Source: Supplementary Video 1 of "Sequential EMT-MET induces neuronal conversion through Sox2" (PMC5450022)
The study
The authors culture mouse embryonic fibroblasts (MEFs, from 13.5-day ICR embryos) in a defined serum-free medium called 5C (DMEM/F12, N2, bFGF, leukemia inhibitory factor, vitamin C and 2-mercaptoethanol) and study how the cells' identity, division and movement respond over two weeks.

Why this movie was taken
It is one of three live-cell recordings made to follow individual cells over the whole treatment. The cells were plated on Matrigel in 6-well plates; for live tracing, the stated density is 20,000 MEFs per well. Unlabelled cells are seen in greyscale transmitted light, with no fluorescent marker. Single panel, one field. The methods give one picture every 60 min; hour 0 is when serum medium was replaced with 5C medium. The yellow clock (hours:minutes:seconds) runs from 0 to about 337 h 51 min. Red scale bar 100 µm.

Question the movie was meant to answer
How do the shape, number, division, movement and survival of the cells change, if at all, during culture in 5C medium, and do all cells behave alike?

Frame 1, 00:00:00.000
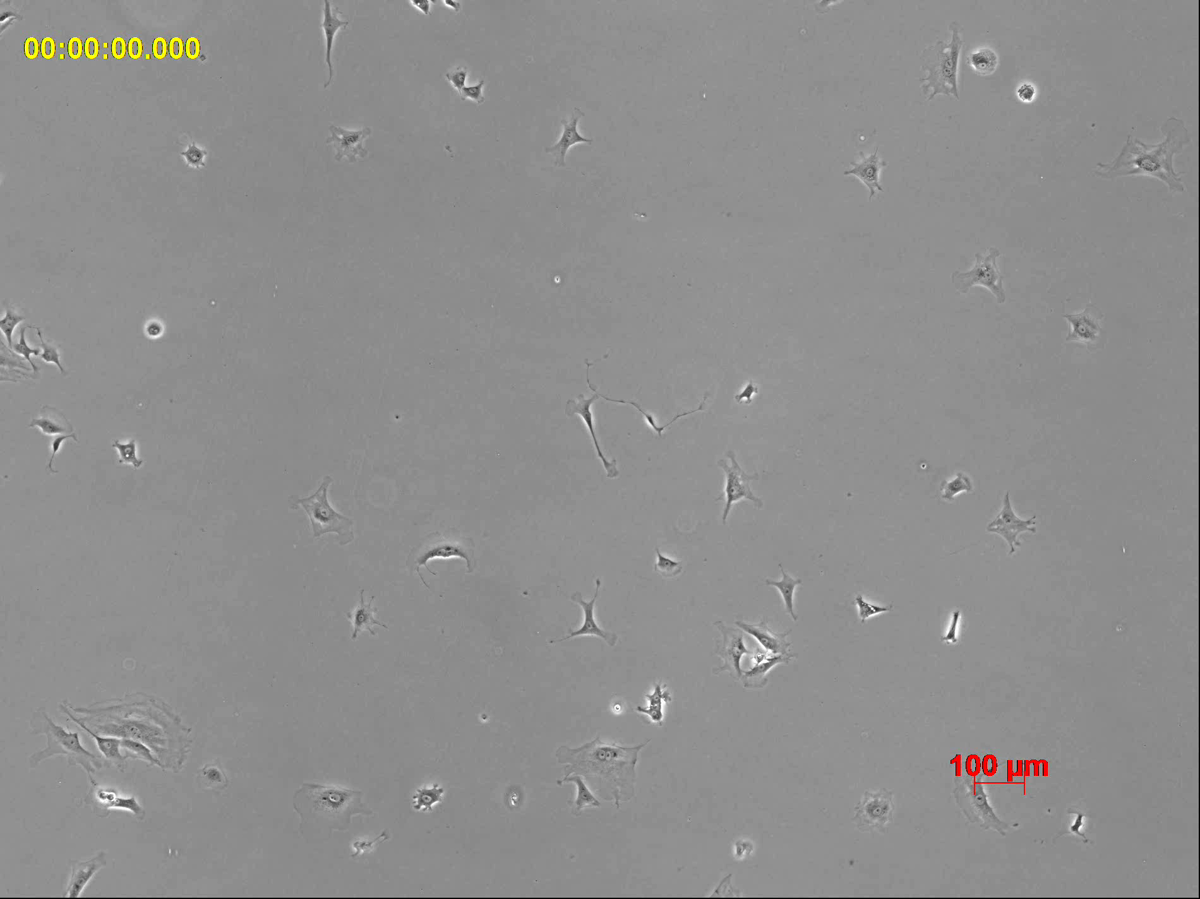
Mouse embryonic fibroblasts are mesenchymal cells that grip the matrix through integrins, push out actin-driven lamellipodia and pull themselves forward by actomyosin contraction. MEF preparations are mixed, since they come from many embryonic tissues. In ordinary culture, serum supplies mitogens, adhesion proteins and lipids such as LPA, which sustain Rho-driven contractility and spreading. Here that supply has just been replaced: bFGF can drive proliferation through FGF receptors and ERK, LIF signals through gp130 and STAT3, N2 provides insulin and transferrin, and Matrigel offers laminin and collagen IV. The experiment asks whether this narrower set of signals keeps the cells alive, dividing and fibroblast-like, and whether all of them respond alike.

At hour 0 the cells still reflect their serum history. Roughly fifty are scattered, mostly alone with open matrix around them, so crowding should not yet limit division or movement. They already differ: some are thin and broadly spread, with a clear nucleus and nucleoli; many are small and star-shaped; a crescent-shaped cell with a broad thin margin looks polarized for migration; and a central pair has long, slender processes. A few are round and bright, which could mean mitotic, poorly attached or dying; one frame cannot separate these, or show movement.

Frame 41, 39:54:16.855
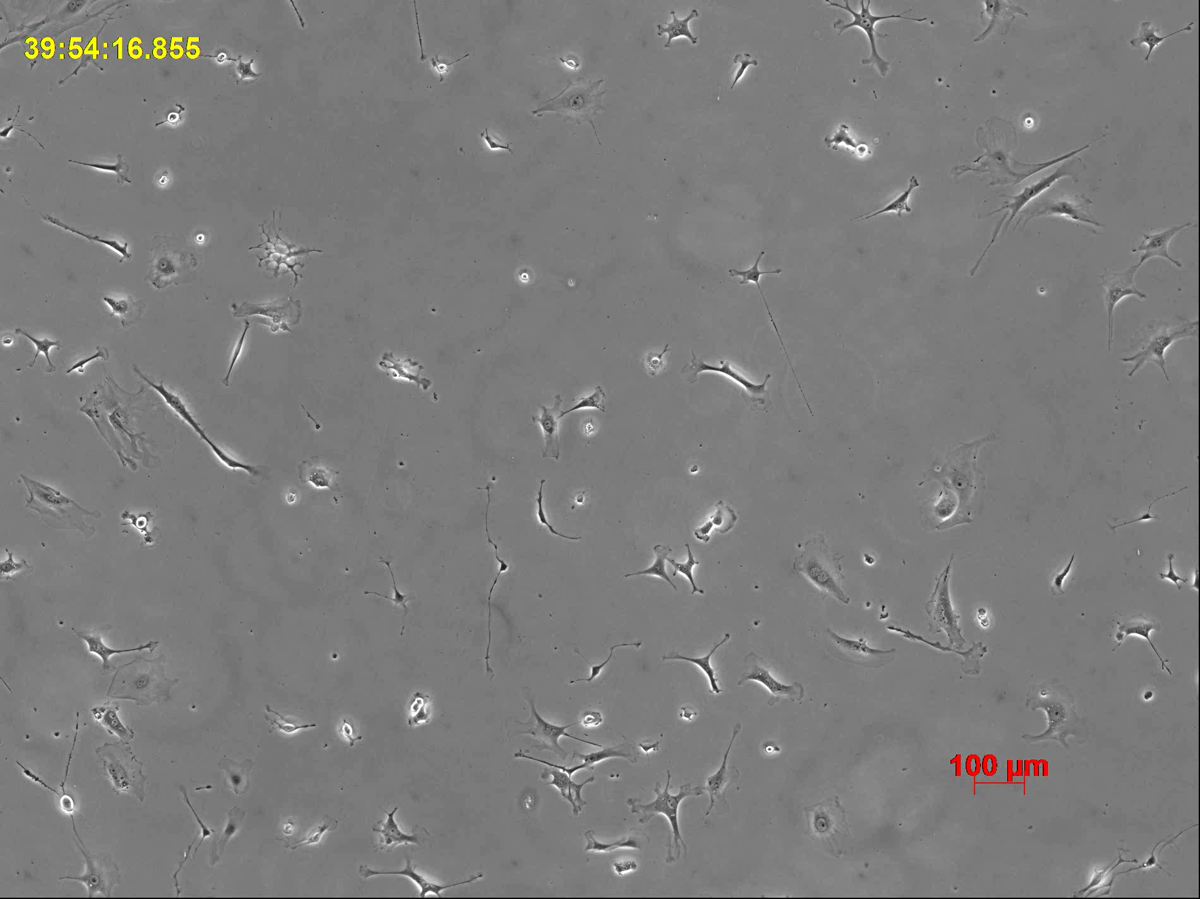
Over the first 40 hours the fibroblasts stay alive, motile and able to divide without serum. Their arrangement is reshuffled every few hours, and attached cells rise from roughly fifty to perhaps eighty or more. At about 16 hours a star-shaped cell in the upper left rounds into a bright oval, and an hour later two small, touching, branched cells lie in its place, as expected of mitosis and re-adhesion. Division, probably driven by bFGF through ERK, therefore explains part of the gain, although migration into the field could add to it.

Many cells are now narrower, with small bodies and two to four long processes. One trails a very thin tail. That fits weaker Rho-driven contractility once serum LPA is gone, which would let protrusions extend while rear retraction lags, though this is a guess. The response is uneven: some cells remain broad and flat, and others are spindle-shaped. Slender bipolar cells need not be conversions: the one near the centre at hour 0 crawls for at least 18 hours without losing that form.

Round and blebbed, fragmented-looking cells and small debris have also accumulated. Some cells are therefore probably dying while the population grows, although some of the round ones may be mitotic.

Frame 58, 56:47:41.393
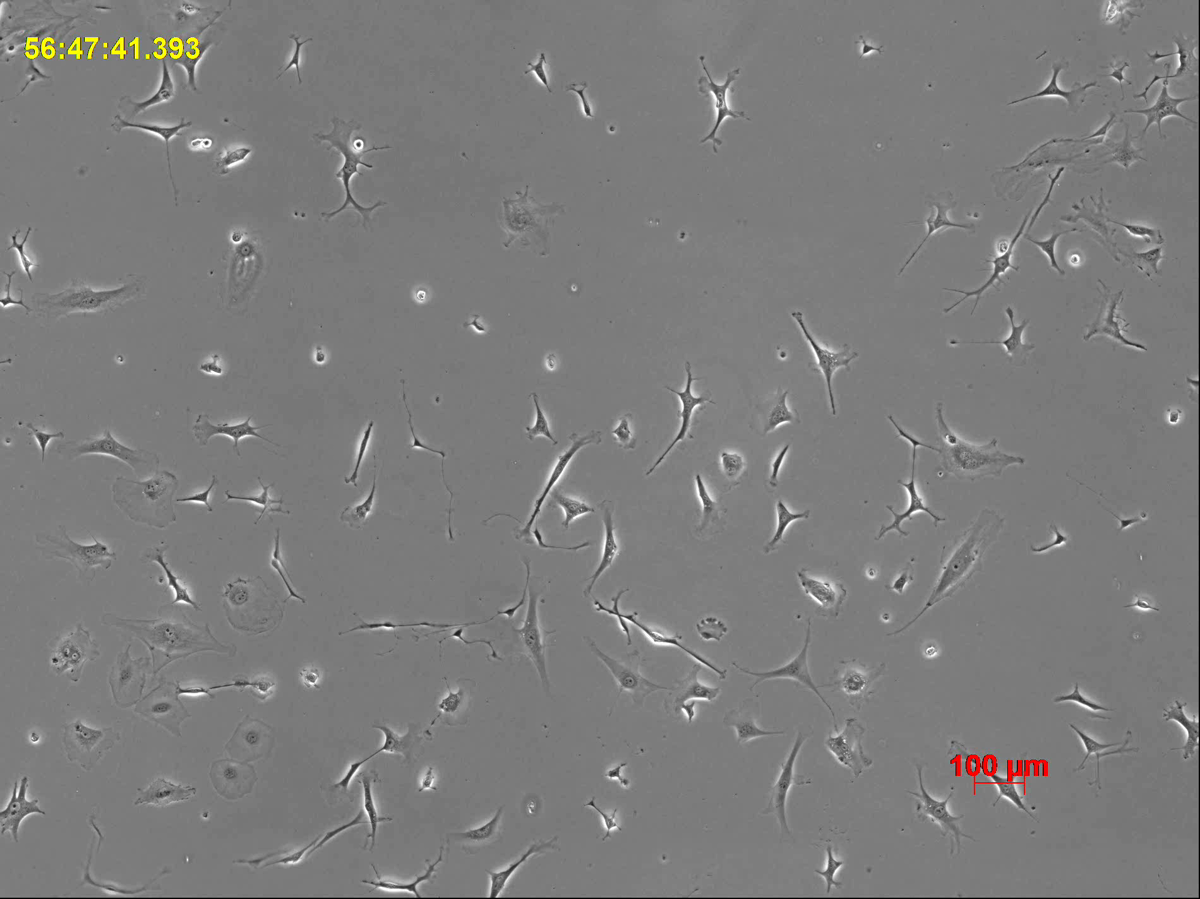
The fibroblasts continue to crawl, divide and remodel, and attached cells rise modestly, to perhaps ninety or a hundred. Division can be followed here: at about 52 hours a broad, nucleated cell left of centre rounds up, and an hour later two flat cells lie side by side in its place. Close by, a bright pair of touching round cells gives way to two slender, thin-armed cells, so both flat and fine-process cells probably divide. Migration into the field may add to the gain.

The striking event is brief: around 54 hours many cells pull in their processes and become compact or round and bright, the compact share roughly doubling from one in six to more than one in three, yet within one to two hours it is back to its earlier level and slender arms and broad lamellae have returned. Recovery this fast fits temporary actomyosin contraction or loosened integrin adhesion rather than mass death or synchronized mitosis. A medium change is a likely trigger, since the background brightness shifts, the hourly clock slips, and there is less loose debris afterwards, but none is recorded here.

Behaviour still differs between cells. Broad, thin cells with clear nuclei persist among the spindle and star-shaped ones, and a few low on the left stay near the same place while slender neighbours rearrange, probably because wider adhesion limits their net migration. Rounded cells alone are therefore a poor measure of death.

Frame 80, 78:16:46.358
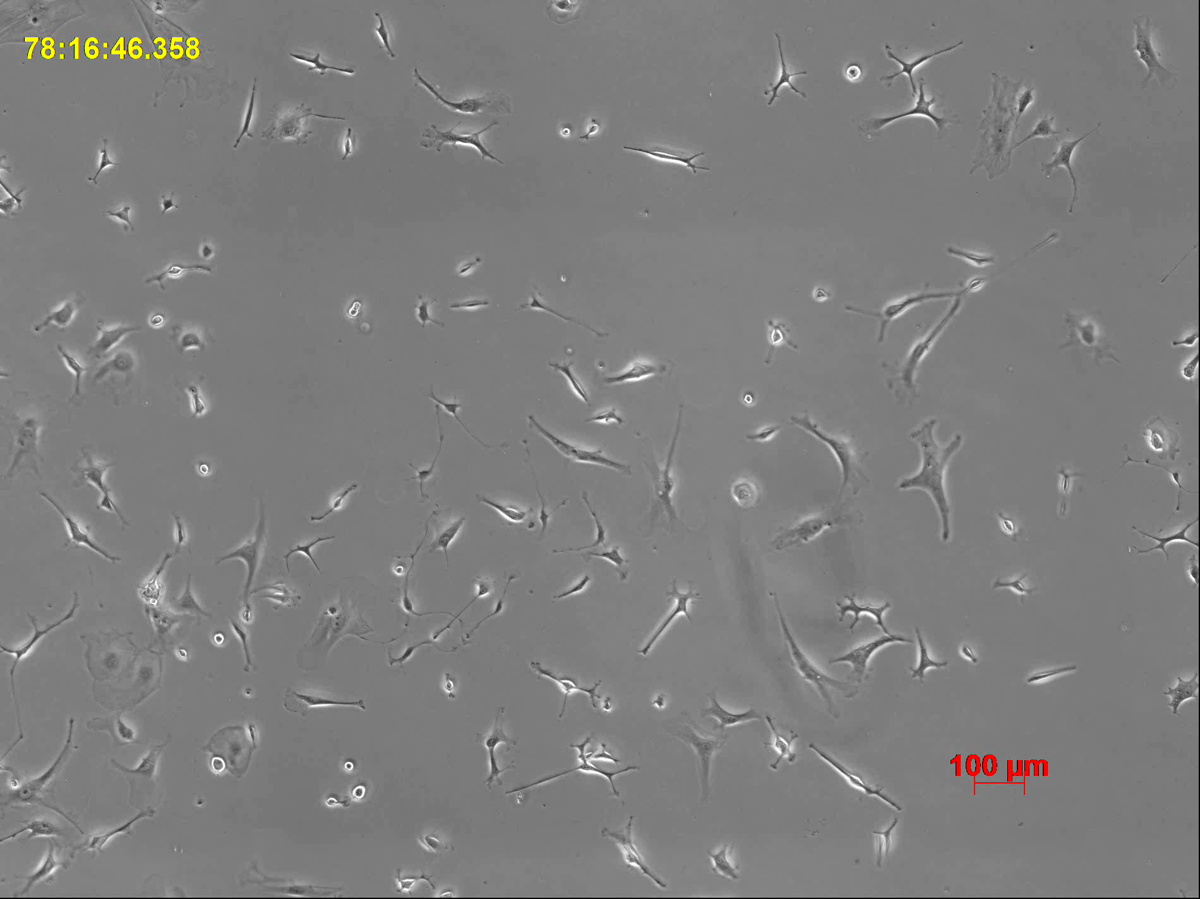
The fibroblast population turns over and crawls without clear net growth: I estimate roughly a hundred attached cells at both ends, against the earlier rise. Division continues, though, so loss or emigration probably offsets it. At about 71 hours an elongated cell on the left rounds into a touching pair, and an hour later separate, re-attached cells lie there. Unlike at 54 hours, there is no sudden collective rounding: compact, bright cells rise from about a tenth to a fifth of the population around 66–67 hours and stay at a fifth to a quarter to the end. That fits a gradual mixture of mitosis, poor adhesion and shrinking cell bodies better than a contraction followed by recovery.

Shape is fluid. Single cells draw out processes of around 300 µm, and the set of elongated cells differs within hours. This fits protrusion outrunning rear retraction, as guessed before. Many cells now have small bodies with short spindle or branched arms.

The motility contrast strengthens: broad, flat cells low on the left keep nearly the same positions while slender neighbours replace one another. They probably hold stronger, wider adhesions, which would limit their travel without preventing division.

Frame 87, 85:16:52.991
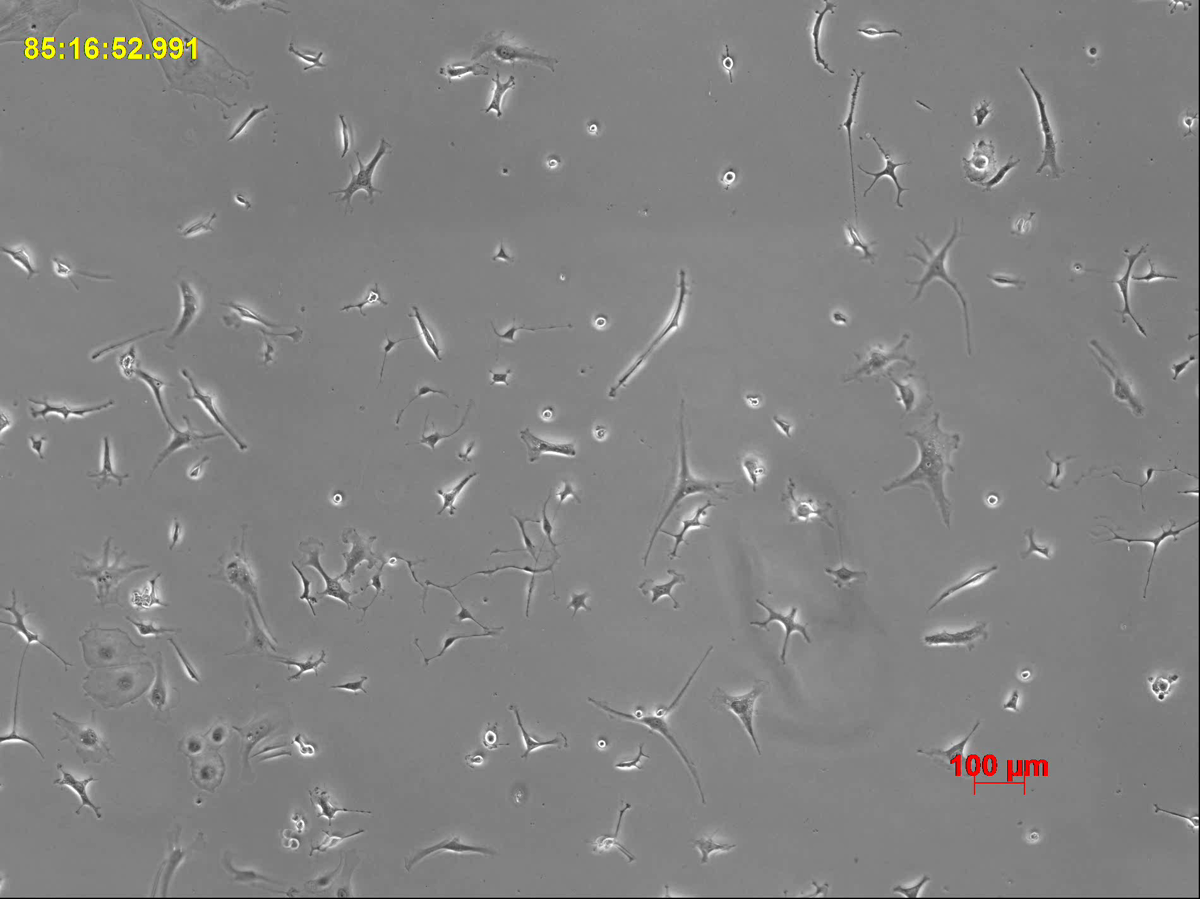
The fibroblasts hold at roughly a hundred attached cells without obvious net growth, and their movement remains strongly split. The small spindle and star-shaped cells change neighbours almost hourly, while a thin, spread cell near the centre, a large flat cell to its right and the flat pair low on the left stay nearly in place. The central cell still remodels, going from a roughly bipolar form to unequal branches, so actin protrusion continues while firm adhesions probably limit its displacement.

Spreading does not guarantee persistence. A broad cell right of centre appears to narrow and then round up over about three hours, staying compact and ragged to the end. Another in the upper right retracts into a refractile, bubbly form. Rounding this prolonged fits failing adhesion or early death better than ordinary mitosis, though recovery is possible. Conversely, a round cell near the centre regains a small angular body without a visible daughter, again showing that rounding alone is not death.

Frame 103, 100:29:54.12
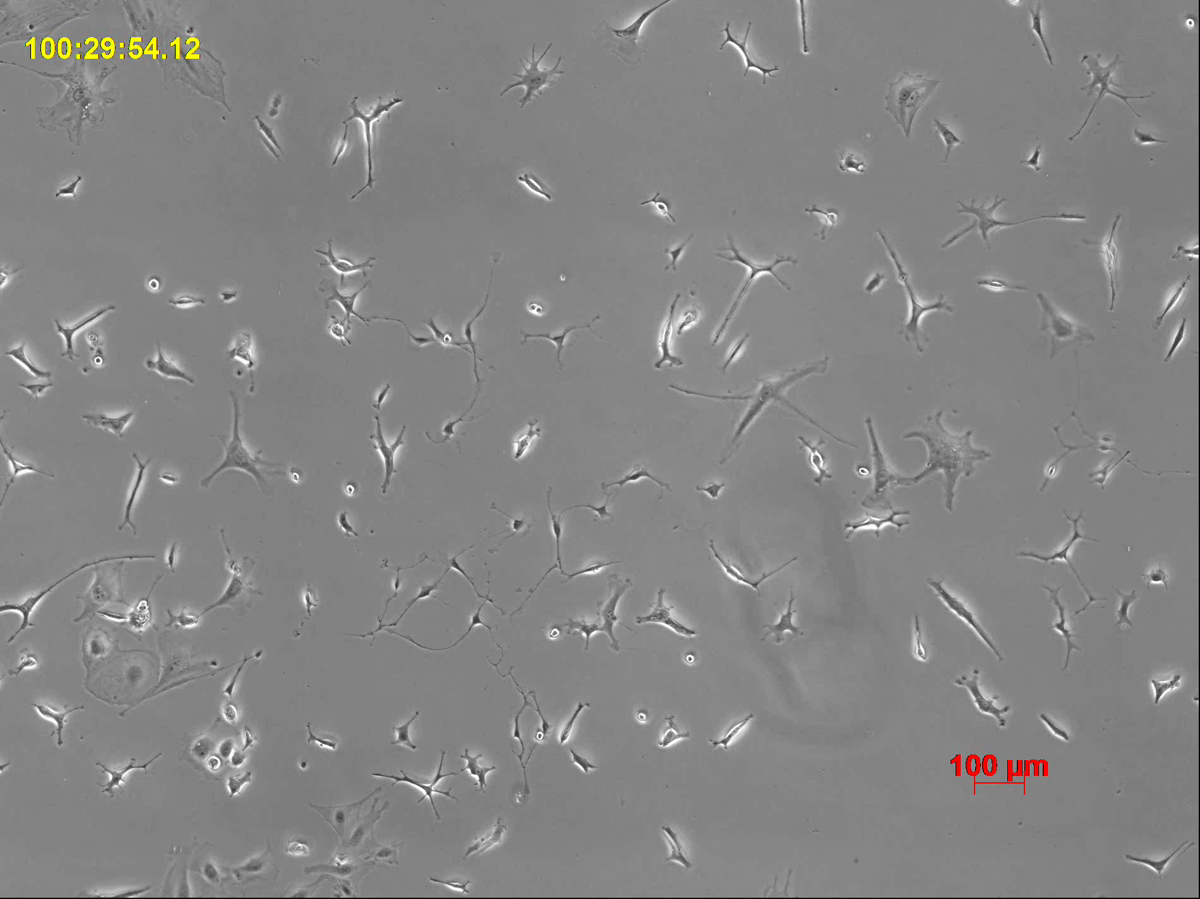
The fibroblast population keeps reshaping without obvious net growth, still roughly a hundred attached cells, so any division is probably balanced by loss. Small-bodied cells with hair-thin, beaded or branching processes now form a wider, loose network below and left of centre, some nearly touching tip to tip. Its links rearrange within hours, so they are probably exploratory contacts rather than stable junctions. The form looks neuron-like, but shape alone cannot separate a changing fibroblast identity from low contractility or a neural-crest-derived minority in the culture.

Two earlier readings need correcting: the thin central cell is not anchored, having crept steadily up and right, perhaps 200–250 µm in 15 hours, while switching between branched, bipolar and X-shaped forms. And the bubbly cell in the upper right seems to have respread into a flat cell with a clear nucleus, so its rounding was probably reversible detachment, not early death. The large flat cell at right and the low-left pair do stay put.

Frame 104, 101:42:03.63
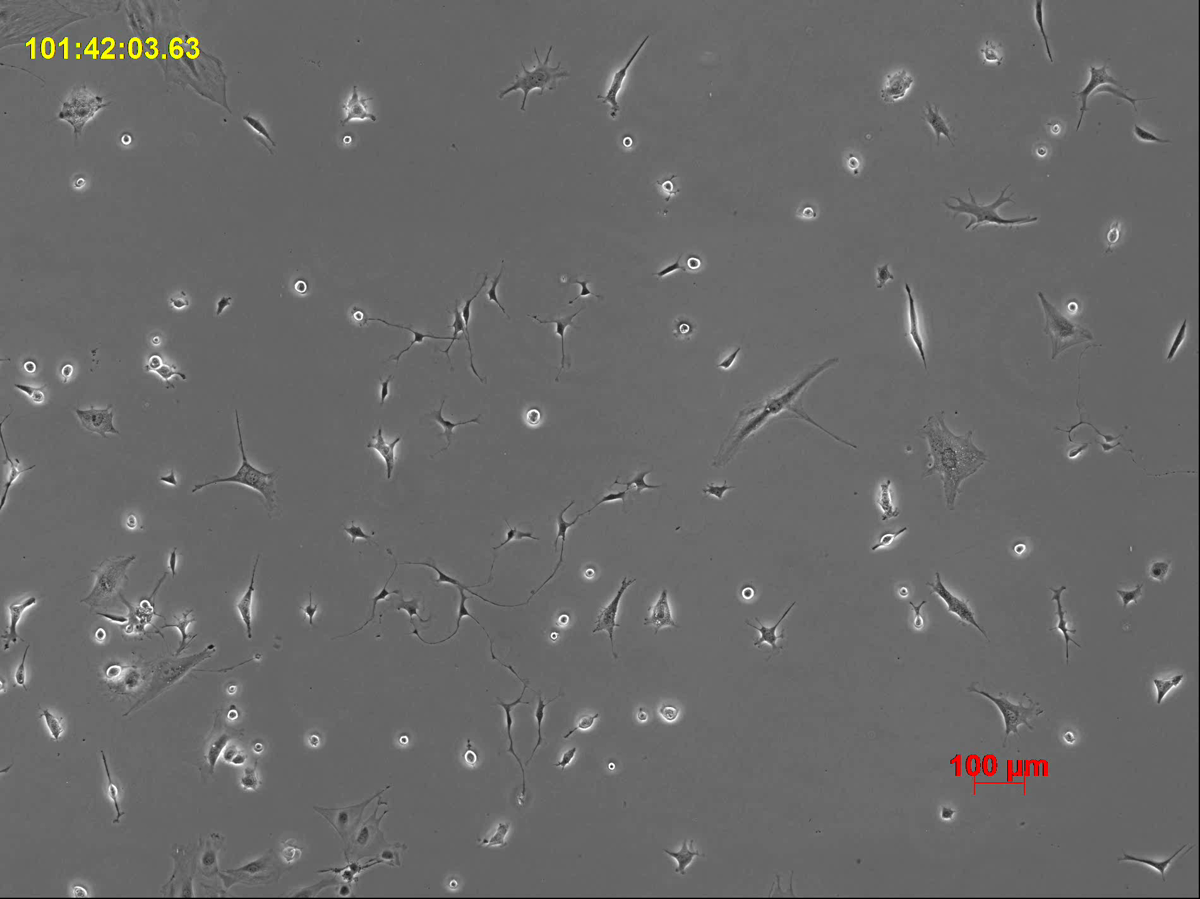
Many fibroblasts abruptly lose their spread form between these two pictures. Small, round, refractile cells rise from roughly a dozen to about thirty, and a long Y-shaped cell in the upper left is apparently reduced to a compact triangle. So many at once, with the clock slipping to 72 minutes, fits another disturbance, probably a medium change, causing actomyosin contraction or loosened integrin adhesion, as around 54 hours. Synchronized mitosis is unlikely; some cells may be dying or have been washed away.

The response is selective. The thin central cell loses one arm but stays spread, and the large flat cell at right holds its place. The network cells below centre keep hair-thin processes, probably supported by microtubules and low in contractility. Flatness is no guarantee, though: the respread upper-right cell is bubbly again, and the low-left pair, earlier called stationary, has changed, with refractile bodies where a broad nucleated cell lay. Only respreading will separate reversible rounding from death.

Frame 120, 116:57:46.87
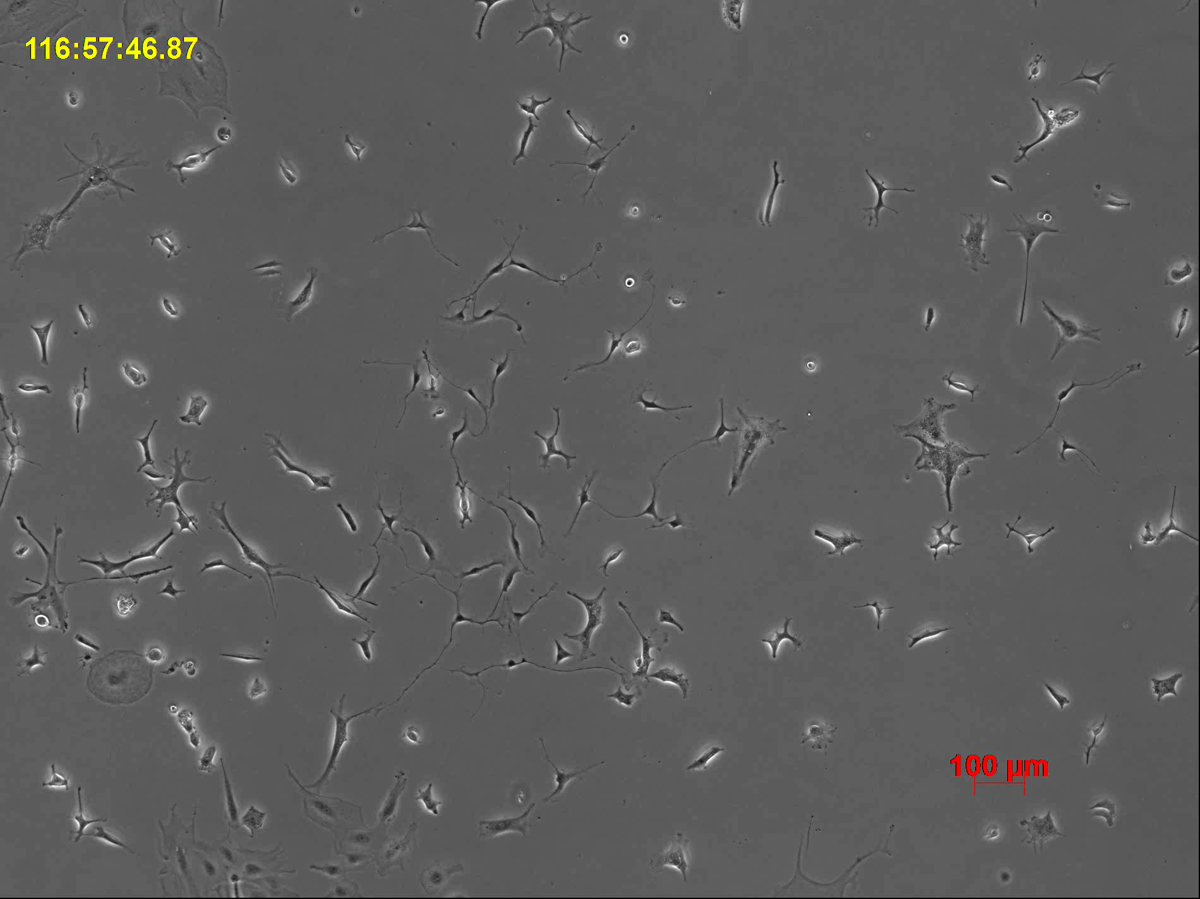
The fibroblasts recover quickly, so most of the rounding at 102 hours was reversible contraction or loosened adhesion, not death. Within three hours many have re-extended arms and lamellae, and by 117 hours only a handful of round cells remain. Attached cells now number perhaps 110–120. Respreading explains much of this apparent gain; division or immigration may add some. A few blebbed clusters low on the left stay refractile and are probably dying. A smaller clock irregularity near 114 hours brings no comparable rounding, so interrupted recording alone is not the cause.

One cell of the low-left flat group was not lost, as I had feared: by about 105 hours a broad nucleated cell is there again, and it becomes a disc roughly 130 µm wide that hardly moves. Its lamella extends all round, so traction is probably balanced, without a front or rear. Nearby spindle cells keep sliding and realigning. The fine-process network has become denser through the centre, but its links still rearrange, consistent with exploratory contacts.

